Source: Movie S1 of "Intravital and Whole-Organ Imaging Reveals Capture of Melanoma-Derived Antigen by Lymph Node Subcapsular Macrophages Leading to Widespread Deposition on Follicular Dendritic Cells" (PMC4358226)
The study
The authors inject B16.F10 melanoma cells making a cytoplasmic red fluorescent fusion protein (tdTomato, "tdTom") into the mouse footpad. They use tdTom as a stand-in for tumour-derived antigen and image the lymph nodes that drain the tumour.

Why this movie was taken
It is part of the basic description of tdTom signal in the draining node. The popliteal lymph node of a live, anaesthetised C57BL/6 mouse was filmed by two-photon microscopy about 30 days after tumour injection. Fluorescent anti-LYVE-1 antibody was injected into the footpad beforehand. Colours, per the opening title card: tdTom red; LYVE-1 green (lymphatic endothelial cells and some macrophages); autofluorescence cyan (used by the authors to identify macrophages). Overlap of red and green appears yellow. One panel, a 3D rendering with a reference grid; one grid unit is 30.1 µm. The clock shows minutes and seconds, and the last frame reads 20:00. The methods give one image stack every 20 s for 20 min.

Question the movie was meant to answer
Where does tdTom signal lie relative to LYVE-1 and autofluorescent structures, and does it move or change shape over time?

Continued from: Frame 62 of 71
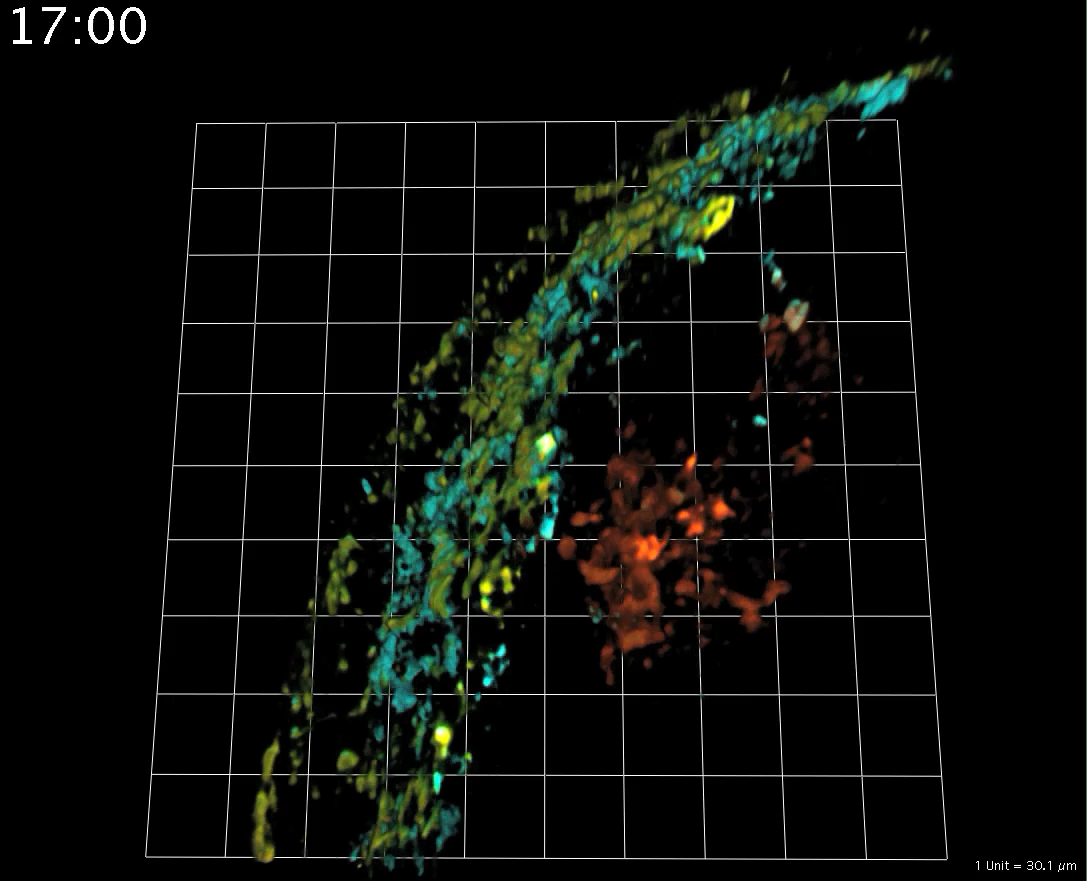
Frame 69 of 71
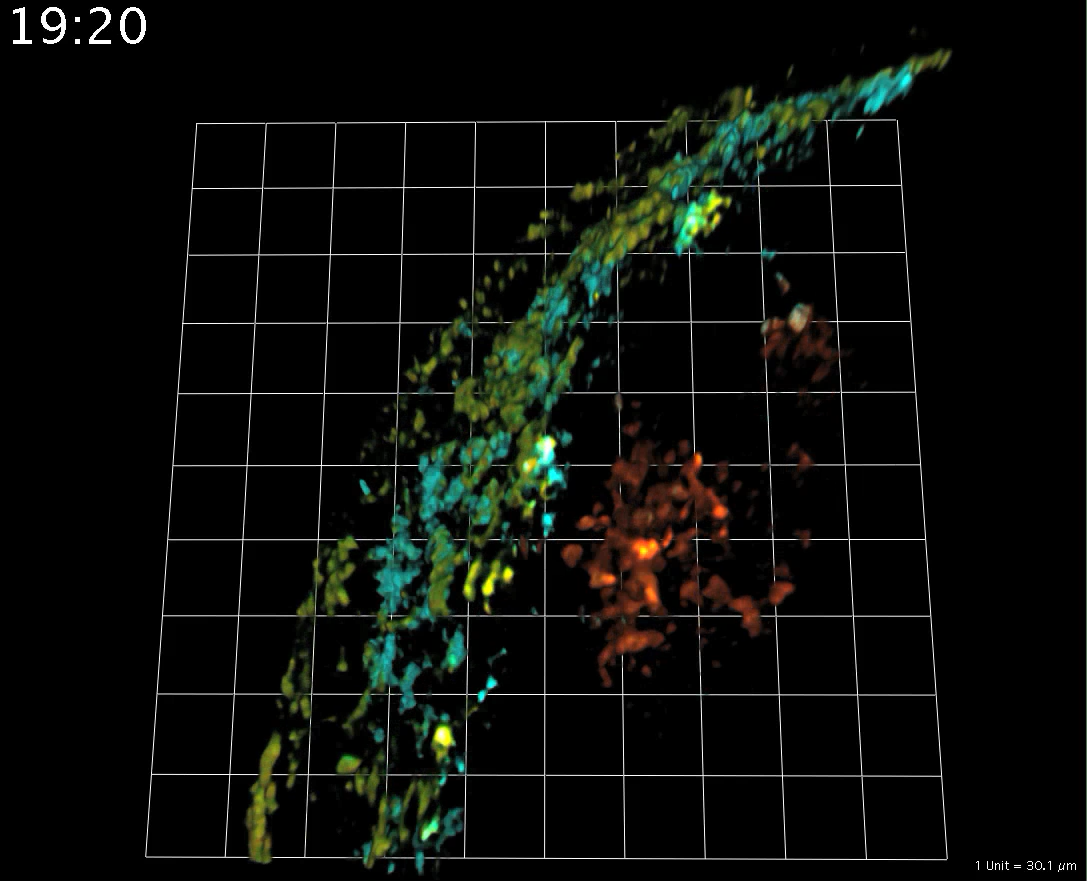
The deep network is still holding tdTom in place as filming nears its end, but its arms look thinner and more broken up, and the lowest lobe has nearly separated from the main mass. The central focus persists for the whole interval, so it is more than flicker. Two further foci join it in the main mass from about 18:00, one between it and the lowest lobe and one facing the rim, while lobes on the side away from the rim, bright at 17:00, fade or shrink. Bright tdTom is thus shifting in place within the network. Antigen-bearing processes probably thin and bunch locally while their cell bodies stay anchored, although a changing depth would also bring some parts up and lose others.

The rim is more changeable. The LYVE-1 cluster that had been a ring briefly rejoins along one side, then settles into short parallel strips. Opposite the deep network, a LYVE-1-positive body gains autofluorescence. Farther up the rim, a compact LYVE-1-positive body turns granular, and strong autofluorescence appears beside it in the last 20 s. A macrophage changing shape, or a second one entering the sampled depth, would explain these changes. No tdTom visibly crosses the gap to the deep network.

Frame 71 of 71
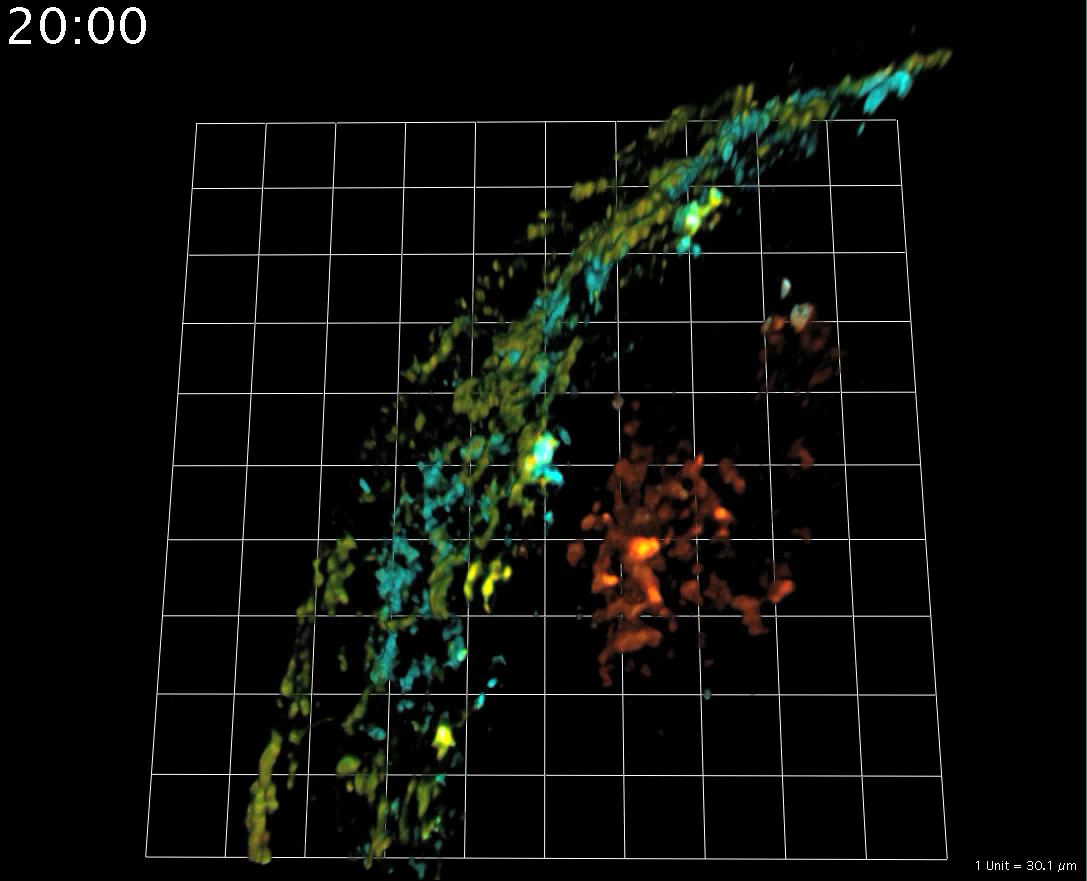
The deep network ends the recording still holding its tdTom. In these last 40 s its central focus broadens and brightens slightly, a rim-facing lobe shrinks and a small piece appears on the opposite edge. Autofluorescence drops along much of the inner rim meanwhile, so sampled depth is probably shifting again and these small changes need not be active movement. At the rim, the LYVE-1-positive strips start to join at one end, consistent with a macrophage still changing shape.

Over 20 minutes, tdTom persists in an anchored, largely LYVE-1-negative network whose fine processes and bright foci change while its body only drifts, about 15 µm against about 11 µm for the rim. Signal in the tdTom channel also follows LYVE-1 all along the rim, but at so constant a ratio that it cannot be counted as antigen there. The network's form and stability favour antigen retained by stroma, probably follicular dendritic cells, but sessile macrophages or dendritic cells remain possible without a cell-specific marker. Rim-facing lobes met autofluorescent rim cells in projection for several minutes, yet no transfer is seen, so the deposit probably formed earlier or fills too slowly to show here.

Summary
The popliteal node filters lymph from the melanoma-bearing footpad: sinus endothelium guides the flow, while phagocytes and stroma can capture what it carries. From 00:00 to 20:00, tumour-derived tdTom marks a branched, largely LYVE-1-negative network beneath the rim. The network stays anchored apart from cumulative drift: about 15 µm overall, from 9 µm at its lowest lobe to 19 µm at its far arm, against about 11 µm for the rim. Its fine arms join, thin and separate. The rim, probably the subcapsular sinus, is a LYVE-1 band with autofluorescent cells, presumably macrophages. Signal in the tdTom channel follows LYVE-1 there at a nearly constant ratio, so bleed-through may account for it.

An autofluorescent body inside the network changes from beads (00:00 to 05:40) to a partial ring (about 8:00) and a crescent (11:00), shrinks by 14:00 and is gone by 17:00. tdTom foci brighten first away from the rim (from about 8:00, strongest near 15:00), then in the centre (from about 15:20). At the rim, a LYVE-1-positive ring is present from the start, nearly closes by 11:00, reopens by 14:00, breaks at about 16:40 and ends as strips. Rim-facing lobes touch autofluorescent rim cells in projection from about 6:40 to 13:00, but no transfer is visible. The network's form and stability suggest antigen held by stroma, probably follicular dendritic cells.

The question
The movie answers this partly. On location, the deep deposit clearly has little LYVE-1 and few autofluorescent bodies (02:40, 11:00, 20:00). Overlap with LYVE-1 at the rim is unresolved: it is uniform along the band, whereas a companion movie of this sinus shows tdTom as sparse fragments in or beside macrophages. On movement, the deep deposit does not migrate; its far arm can be followed from 00:00 to 20:00. Fine shape does change, in the deep arms and foci (11:00, 17:00, 20:00) and the rim ring, but depth drift contributes an unknown share. The deep cell's identity needs another marker.

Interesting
1. The deep network's tdTom becomes concentrated in foci that appear, move in prominence and fade (beads at 8:00, far-side lobes at 15:20, centre at 17:00, two more by 19:20). The holding cells may bunch processes or gather antigen into compartments. Confidence is low to moderate, since depth could matter. Test: image deeper stacks with a follicular dendritic cell label such as anti-CD21/35 and an inert reference dye.

2. An autofluorescent body stays beside the outlying tdTom strands at 02:40, 11:00, 17:00 and 20:00, unlike the one in the main network that disappears. A settled macrophage may hold or sample antigen there. I am confident of the persistent association but not of uptake. Test: label macrophages and check by high-resolution sectioning whether tdTom is inside them.

3. A thin outer LYVE-1-positive strand, a broken line at 11:00 and continuous by 17:00, is separated from the lower rim by a dark gap. The two could be opposite walls of a sinus, or an adjoining lymphatic, revealed by drift. Confidence is low. Test: inject a lymph tracer and stain for Prox1 to see whether the gap is a lumen.

